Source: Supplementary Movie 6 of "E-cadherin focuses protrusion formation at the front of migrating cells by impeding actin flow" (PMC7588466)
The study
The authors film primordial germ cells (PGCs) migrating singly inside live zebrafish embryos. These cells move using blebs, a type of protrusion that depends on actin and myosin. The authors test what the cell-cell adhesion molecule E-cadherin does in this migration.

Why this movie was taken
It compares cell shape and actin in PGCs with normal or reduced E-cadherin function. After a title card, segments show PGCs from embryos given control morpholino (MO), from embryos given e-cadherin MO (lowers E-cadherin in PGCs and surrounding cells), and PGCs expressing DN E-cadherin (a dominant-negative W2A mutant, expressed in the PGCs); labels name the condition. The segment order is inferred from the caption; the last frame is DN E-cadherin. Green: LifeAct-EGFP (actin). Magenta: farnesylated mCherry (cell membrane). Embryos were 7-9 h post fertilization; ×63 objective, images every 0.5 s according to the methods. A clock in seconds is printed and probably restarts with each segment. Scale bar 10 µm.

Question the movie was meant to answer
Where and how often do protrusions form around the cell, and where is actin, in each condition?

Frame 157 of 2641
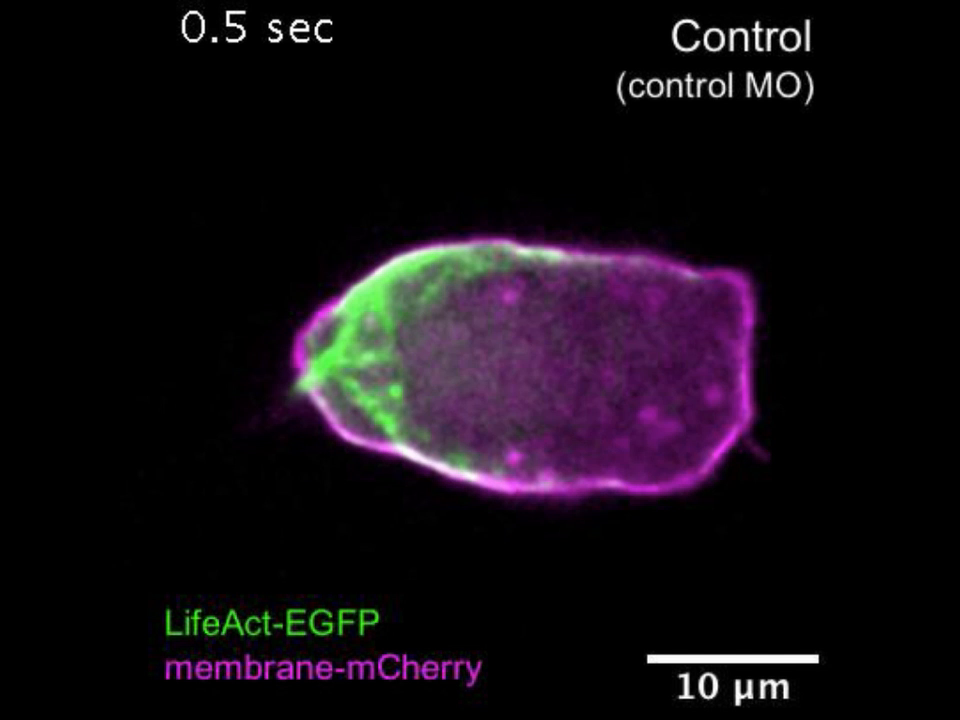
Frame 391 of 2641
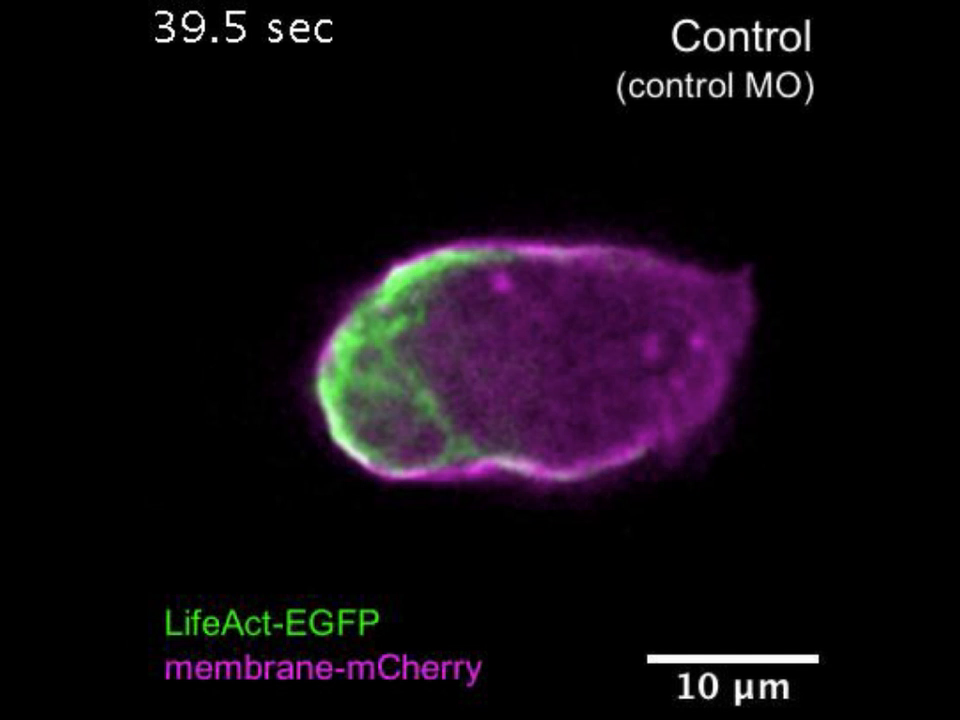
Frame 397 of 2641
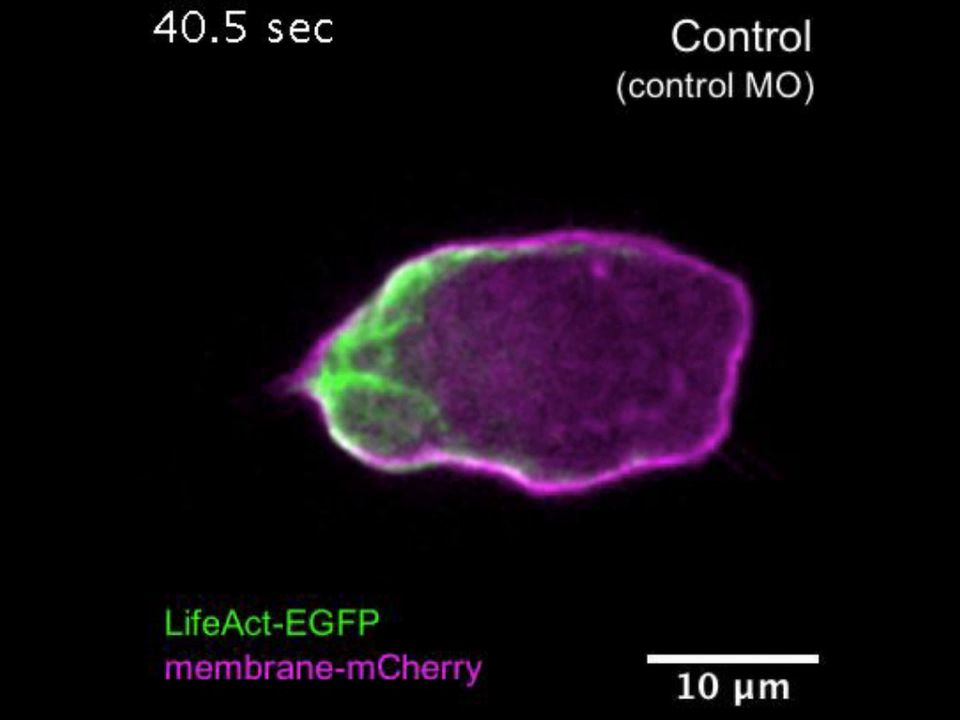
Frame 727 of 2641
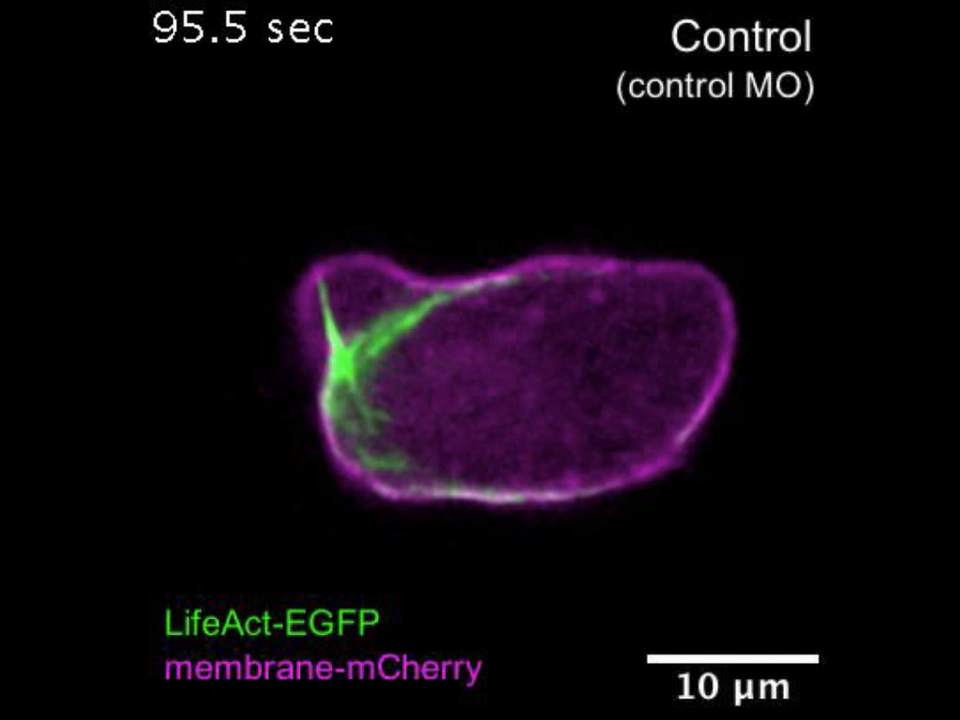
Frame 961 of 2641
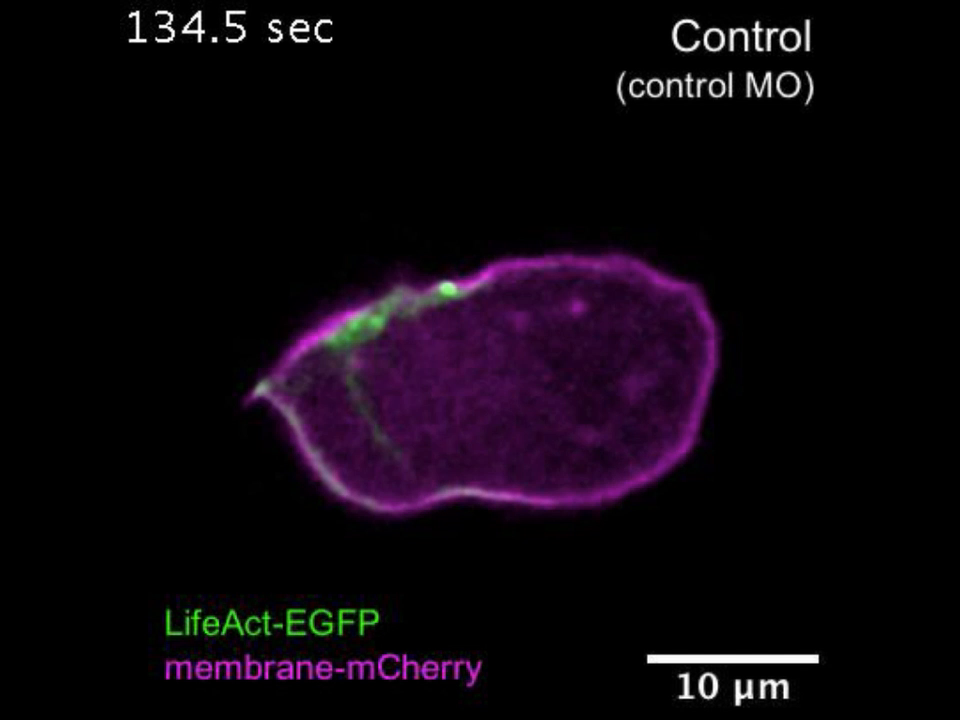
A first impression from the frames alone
The membrane with least visible actin is the membrane that does not bleb. Seen: the control rear shows almost no LifeAct throughout but stays smooth, with only one small corner bulge around 88 s, while blebs form repeatedly where cortical LifeAct is densest. If cortex thickness alone set resistance to pressure, the rear should be the weakest place. Inference: the rear may be held by membrane-cortex linkers, by a thin or LifeAct-poor actin network, or by membrane tension, with front blebs arising because cortex there is under more contraction. Other work places linkers such as Ezrin at the PGC rear, but this movie does not show them.

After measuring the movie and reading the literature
One germ cell's actin-poor rear rarely blebs
In one control germ cell, six of seven blebs formed at the actin-rich front and one at the actin-poor back, a pattern the paper itself plots; other cells in the study do bleb at the back, and how much actin a spot holds did not reliably predict where blebs formed.

The tests that could establish why the rear is quiet (a second actin probe, an ezrin reporter, tether force, volumetric imaging) cannot be run on this material, and the one local test I could run did not support the strong form. Comparing LifeAct just before each bleb with randomly rotated positions gave P=0.12 in the control cell (N=7; 0.054 and 0.02 at other thresholds), 0.75 in the e-cadherin MO cell and 0.17 in the DN cell.

What is seen is narrower. In one control cell, 6 of 7 bulging events were at the front, none on the flanks and one at the rear corner, the small bulge the first reader noted near 88 s. Rear rim LifeAct has a median of 27 display units against 93 on the flanks and 100 at the front, and the outline fluctuates three times more at the front. This holds after the apparent refocus at 40 s, and the same measure finds rear blebs in both reduced E-cadherin cells.

Three results cut the claim down. The rear LifeAct-to-membrane ratio equals that of newborn bleb membrane, and vesicles leak similar green, so the movie cannot say whether the rear cortex is thin or missing. Both control cells of Movie 1 show a rear rim above cytoplasm. Low-actin membrane does bleb: 4 of 4 rear events in the MO cell and 3 of 4 in the DN cell began below the median, and rear bulges appear in 3 of 5 other polarised cells, one starred by the authors. And the control flanks are actin-rich but silent.

The relation is already in the source paper. Fig. 3b, from 4 cells and 20 blebs, places about 65% of control blebs in the front bin and about 20% in the rearmost, where actin is lowest; Fig. 3c uses outlines from this movie. The text assigns rear protrusions to rear myosin, and Fig. 4 ties blebbing to actomyosin enrichment. Pooled profiles are flat from mid-cell to rear, and E-cadherin is roughly even around the cell. That linkers such as Ezrin and Esyt2a collect at the germ cell rear and suppress blebs is reported in two reviews I opened.

So the puzzle of a weak place that does not bleb is mostly answered: bleb placement needs contraction and detachment, not merely little actin. That this answer applies to this particular rear is inference. The only unprinted detail left is the floor-level rear LifeAct of a single cell, which may be a display effect.

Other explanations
(a) A thin rear cortex invisible at this display setting: likely contributes (60%). For: both Movie 1 control rear rims stand above cytoplasm. Not testable in this movie, where the rear signal is at floor. (b) Blebs missed through focus or one plane: may lower the rear count (25%); against it as a full account, the asymmetry holds after the refocus. (c) Membrane tension or attachment to neighbours: early rear is flat or concave with corner fibres; untested (20%). A concave rear would favour detachment on the curvature account, which goes against curvature as the reason for quiet. (d) Lower local pressure at the rear: untested (15%). (e) One-cell sampling: the strict 'does not bleb' form is mostly this; pooled controls in the paper have about 20% of blebs in the rearmost bin. Not exclusive, so the figures do not sum to 100.

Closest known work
Nearest: PMC7588466 (source, opened): same relation plotted in 4 cells; gives an actomyosin/friction account and shows some rear blebs. PMC8260996 (opened): review of zebrafish PGC migration; actin-rich front, linker-rich rear where blebbing is inhibited; the same explanation as the finding's inference. PMC9337749 (opened): bleb review; rear linkers in several cell types and cortex breaks at a contractile front. The primary paper they cite, Olguin-Olguin 2021, was not found in my search and not opened. PMC4598863 (opening of abstract only): Dictyostelium rear actin sheath; differs in a strong rear cortex. PMC5532237 (opening of abstract only): geometry and membrane tension choose bleb sites in Dictyostelium. Left as new: only that rear LifeAct in this one cell matches newborn bleb membrane, which may be a display-floor effect.

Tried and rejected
Frozen or repeated frames: none found. Bleaching as the cause of the low rear ratio: rejected, it is low from the first third. Faint rear rim at high gain as cortex: not accepted, as it matches fresh bleb membrane and vesicle leakage. Claim that local actin predicts bleb sites: tested by rotation, not supported across cells. Events near outline jumps (frames 396, 1281) left out of counts. Absolute LifeAct between conditions not compared because display scaling differs. One script failed on a syntax error and gave no data. Could not be run: utrophin v LifeAct, ezrin reporter, tether force, volumetric imaging, acute linker release.

